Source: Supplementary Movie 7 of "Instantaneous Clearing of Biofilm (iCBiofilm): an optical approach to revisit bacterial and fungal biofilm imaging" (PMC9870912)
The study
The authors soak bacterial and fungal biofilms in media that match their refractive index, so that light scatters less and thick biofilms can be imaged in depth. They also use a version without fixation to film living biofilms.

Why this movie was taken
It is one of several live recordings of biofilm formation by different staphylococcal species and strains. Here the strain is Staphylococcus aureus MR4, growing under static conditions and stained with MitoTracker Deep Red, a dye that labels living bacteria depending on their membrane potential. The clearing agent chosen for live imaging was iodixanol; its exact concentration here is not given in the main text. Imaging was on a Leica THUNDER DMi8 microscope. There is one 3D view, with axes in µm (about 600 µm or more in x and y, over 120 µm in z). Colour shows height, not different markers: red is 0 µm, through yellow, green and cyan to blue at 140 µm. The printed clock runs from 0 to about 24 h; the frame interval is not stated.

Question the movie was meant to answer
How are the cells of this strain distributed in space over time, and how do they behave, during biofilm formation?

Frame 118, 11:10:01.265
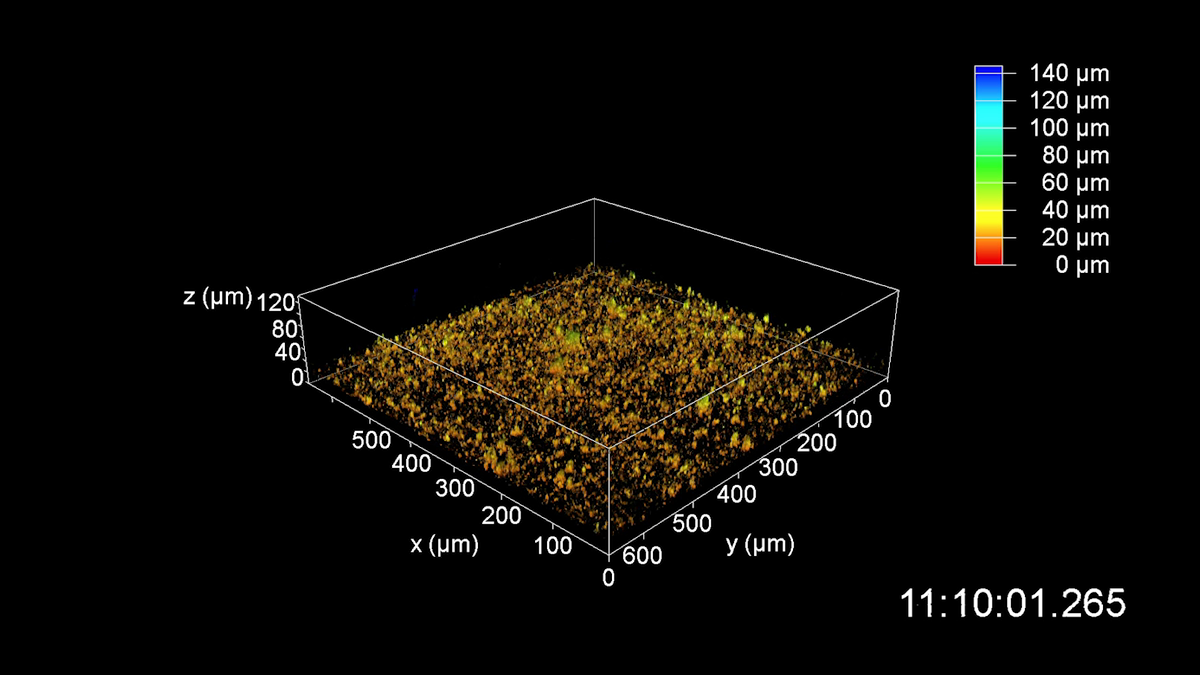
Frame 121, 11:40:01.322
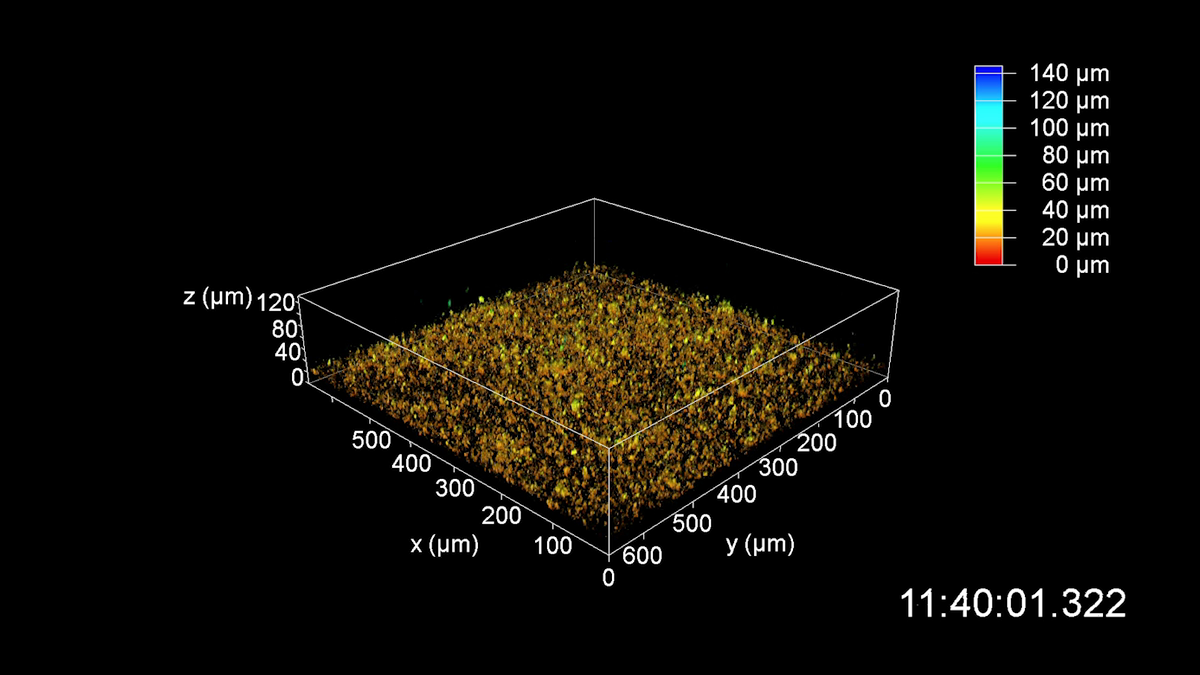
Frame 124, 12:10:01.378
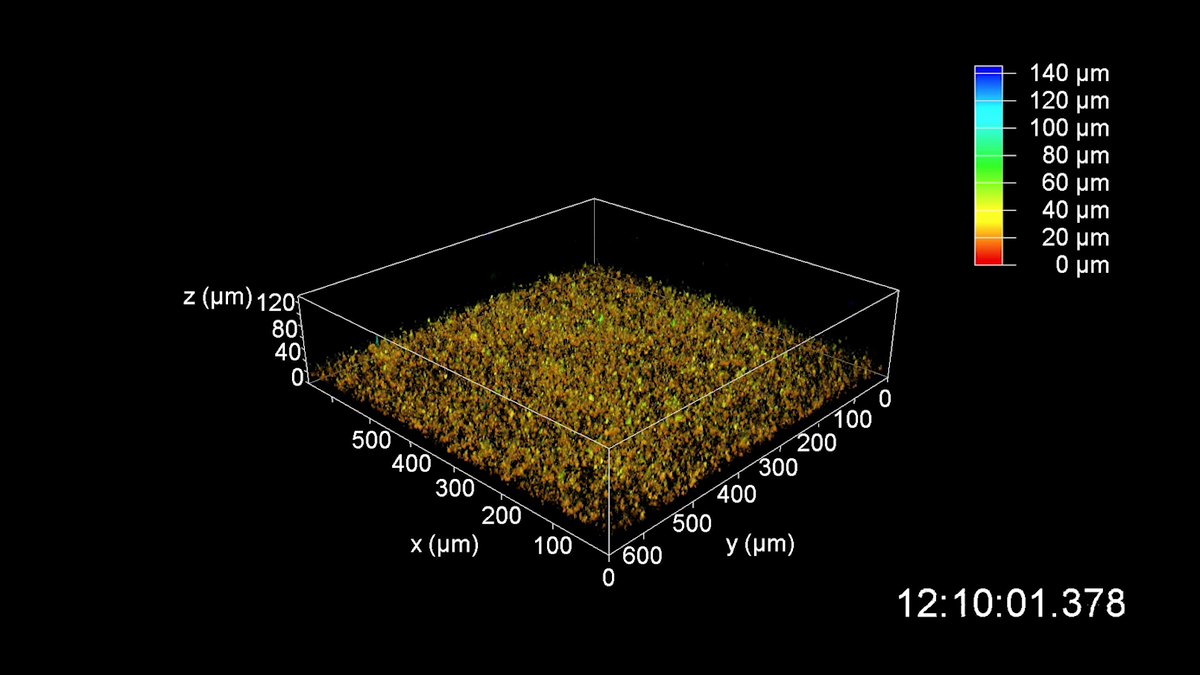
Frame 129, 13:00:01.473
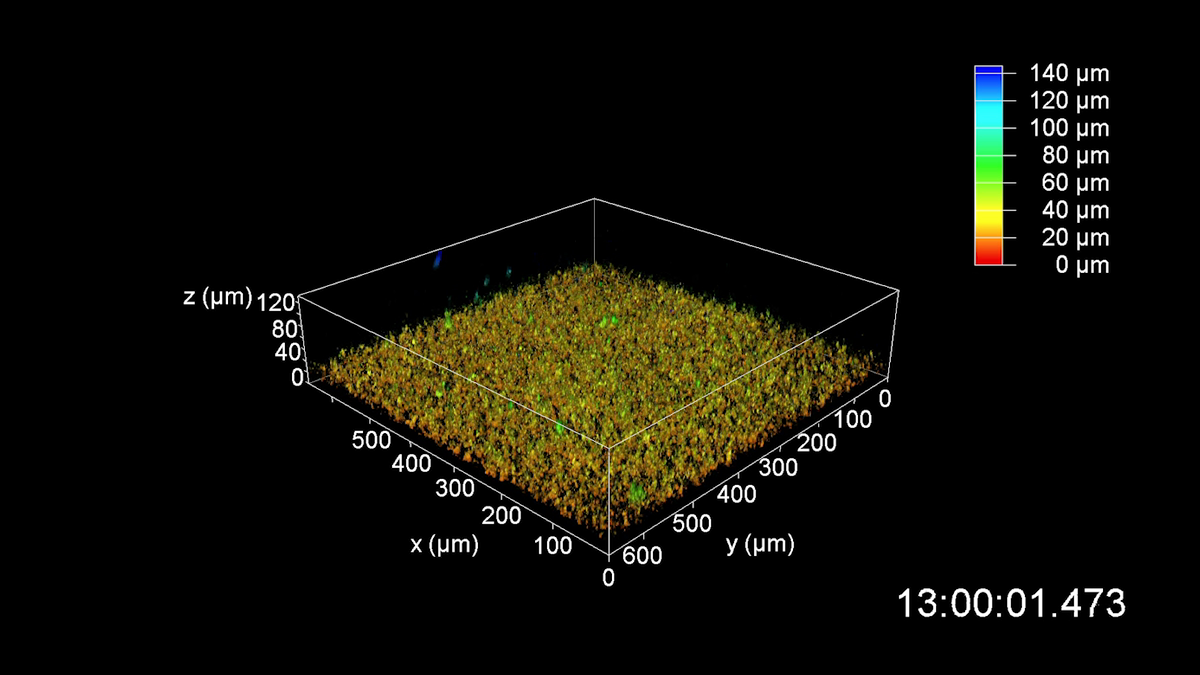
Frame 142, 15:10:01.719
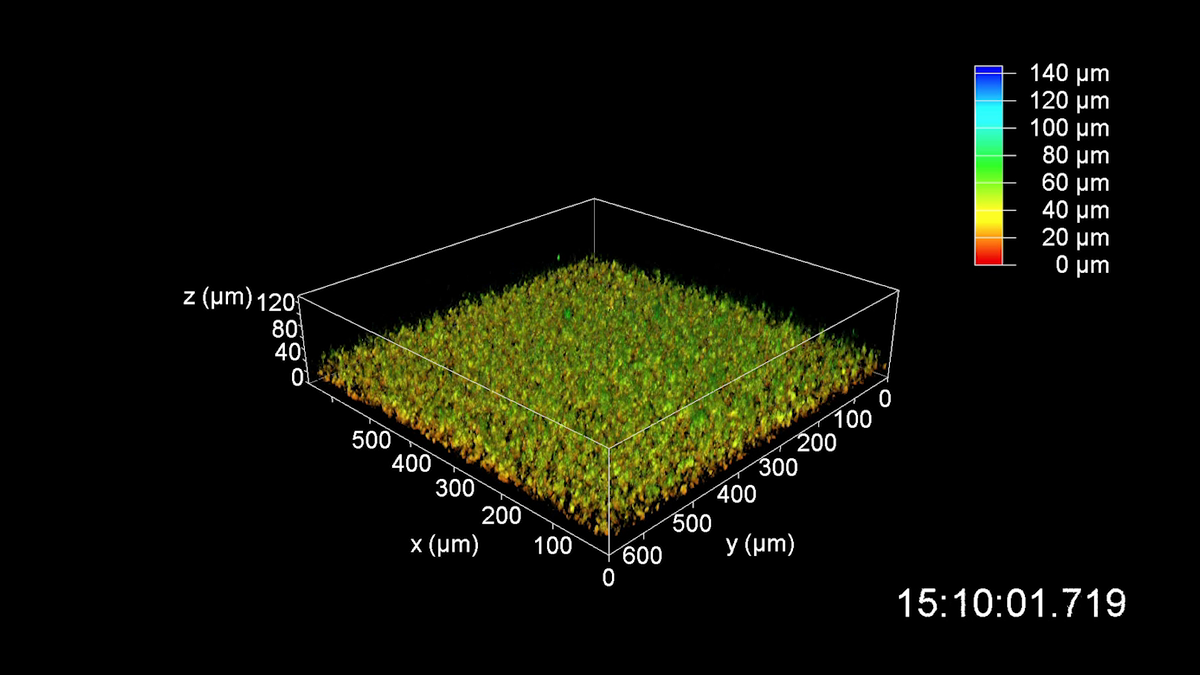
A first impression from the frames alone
The layer is crowded before it is bound: a mobile carpet later locks, like a suspension turning into a gel. Seen: the surface is nearly covered by 12:10, yet the notes find almost none of the fine pattern surviving ten minutes at 11:00-12:30. About half carries over by 15:00, and many clumps hold place by 17:50. High cover and fixation are therefore separated by several hours. Inference: the early carpet may be a dense sediment of loosely held cells that becomes a biofilm mechanically only later, through delayed matrix (for example DNA from lysing cells), simple jamming at high packing, or slower division giving less pushing. According to the notes, a similarly dense layer of SE21 keeps its pattern, so this may be a strain trait. Locking overlaps the end of thickening and comes mostly before the strong loss of dye signal, which gives an order to test.

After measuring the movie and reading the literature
MR4 bacteria cover the glass before staying put
In one film of one S. aureus strain, the visible bacterial layer is almost completely rearranged every ten minutes while it is filling the glass, and its pattern becomes fixed only over the next six or so hours; in one film of a S. epidermidis strain the pattern holds throughout growth.

What cannot be tested comes first. There is one MR4 movie, rendered in 3D at ten-minute steps, with no matrix stain, enzyme, pH or shear test. Mobility and fixation of the visible pattern can be measured; binding, gelation and their chemistry cannot.

MR4 starts with few fixed founders: the pattern is nearly unchanged over ten minutes to about 4 h (17 of 17 usable tiles above 0.7 at f70-72). From 5-6 h, at about 1% cover, newcomers appear that do not stay, while 93% of 54 founder sites remain occupied at 9:00 (chance 28%). As newcomers multiply, retention sinks to 0.12-0.18 at 11:10-12:10, no higher than for frames two hours apart, in 22 of 22 tiles. Drift and noise do not explain this: shifting tiles does not recover the pattern, and the measure reads synthetic replacement almost linearly.

Cover then levels at about 13:30-14:00, but retention keeps rising: 14 of 22 tiles exceed 0.5 near 15:00, 22 of 22 near 16:00, and 22 of 22 exceed 0.7 near 18:00. Pattern memory lengthens from under ten minutes to hours. The first reader's order is right, with corrections. Mobility precedes crowding. During full turnover cover is only about 58-78% of its maximum. Fixation is gradual and overlaps growth's end and the start of dimming. Some clump-scale sites do persist near 10 h.

The lower visible band leads in 24 of 24 frame pairs at 13:50-17:40, but trails later, and lift through colour bands could produce the lead; bottom-up locking is only a lead.

The SE21 movie holds its pattern once colonised (18 of 18 tiles above 0.7 in four windows), though not in its first hours. MR23 tightens more weakly, from 9 to 38 of 40 tiles above 0.7 at constant cover, at another magnification.

Growing cohesion would fit MR4's listing as a DNA- and protein-dependent producer and SE21's as PIA-dependent; pH-driven arrest of staphylococci in polymer is known in artificial biofilms. Early DNA-dependent adherence elsewhere speaks against a purely late role for DNA. Packing, growth arrest, a hidden fixed base and iodixanol buoyancy remain live.

The paper reports only 'highly dynamic and mobile' MR4 cells; Fig. 2 and Supplementary Fig. 6 do not show the MR4 time course. What is left as new is the timing and later fixation. Decisive next steps: replicate MR4, raw-stack correlation by depth, second-scale filming, an iodixanol-free control, and matrix enzymes and gentle shear at 12 and 18 h.

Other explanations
1. Jamming by packing. For: fixation rises as the layer fills and thickens. Against: projected cover is flat from about 13:30-14:00 while r still rises; SE21 is fixed at 2-6% cover. 3D density not measurable. 30%. 
2. Growth stops, so exchange and pushing stop. For: signal peaks at f138 and most fixation comes around and after it; SE21 also tightens as its cover levels. Against: SE21 stays about 0.9 during fastest spread. 15-20%. 
3. Only an overlying layer turns over above a fixed base (the stated refuter). Against: at f120-124 the lowest visible band has r 0.07-0.09, equal to its 200-min value (0.06-0.07). For: founders persist, clump-scale sites partly persist, and rendering hides part of the base. Not excluded for the hidden base, 15-20%. 
4. Iodixanol keeps cells afloat. For: high iodixanol hindered sedimentation. Against: 15% is stated (for MR23), and iodixanol spared pre-formed MR4 biofilm (Fig. 2b). The MR4 condition is not separately stated and there is no iodixanol-free movie. 20% as a helper. 
5. Convection or dish motion stirs a loose layer. Tile shifts at 11-12 h are incoherent. Possible driver, but needs loose cells. 
6. Drift, noise, texture scale: rejected. 
7. Late values are inflated by dim residual signal. Plausible after 18 h; r passes 0.5 near peak brightness, so not the whole effect. 
Rivals overlap, so figures do not sum to 100.

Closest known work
PMC9870912 (source, passages read): reports mobile MR4 cells in this movie; lacks the later fixation and any measure. Nearest outside paper opened: PMC4536489 (passages read): S. epidermidis with chitosan shows dynamical arrest and gains elasticity when pH makes the polymer phase-unstable. Same: staphylococcal cells going from mobile to arrested. Differs: artificial and PIA-like, driven by set pH, not a growing S. aureus layer over time. 
PMC2688759 (passages read): lysis-derived DNA mediates early S. aureus adherence and DNase lowers adherence at all times tested; argues DNA can bind early; no motion data. 
PMC5797107 (passages read): clinical S. aureus biofilms in glucose mostly sensitive to protease and DNase; end-point only. 
PMC4956047 (passages read): review citing pH-driven cytoplasmic-protein attachment (Foulston 2014, PMC4173787, tried and not openable). 
PMC6960292 and PMC9667457 (search abstracts only): exodus; mechanics of DNA-cell mixtures. 
Left as new: timing of turnover and fixation in a growing MR4 layer, and its absence in the SE21 movie.

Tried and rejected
Whole-frame and tile displacement does not restore the pattern at 11-12:30. Finer and coarser bands show the same dip. No post-title pair fell under the 0.03 duplicate-frame test. Exodus of founders: not seen, but after f110 random occupancy (0.39-0.51) makes occupancy uninformative. 'Bottom-up locking' as a headline: withdrawn. The lower band leads in 24 of 24 pairs at f134-157, yet the order reverses in 13 of 14 later pairs, and layer lift through hue bands could cause the lead; SE21 shows the lower band ahead in 0 of 48 pairs, but SE21 never unlocks so it cannot test order. Larger upward shifts in upper bands may be lift or shear and are not claimed.

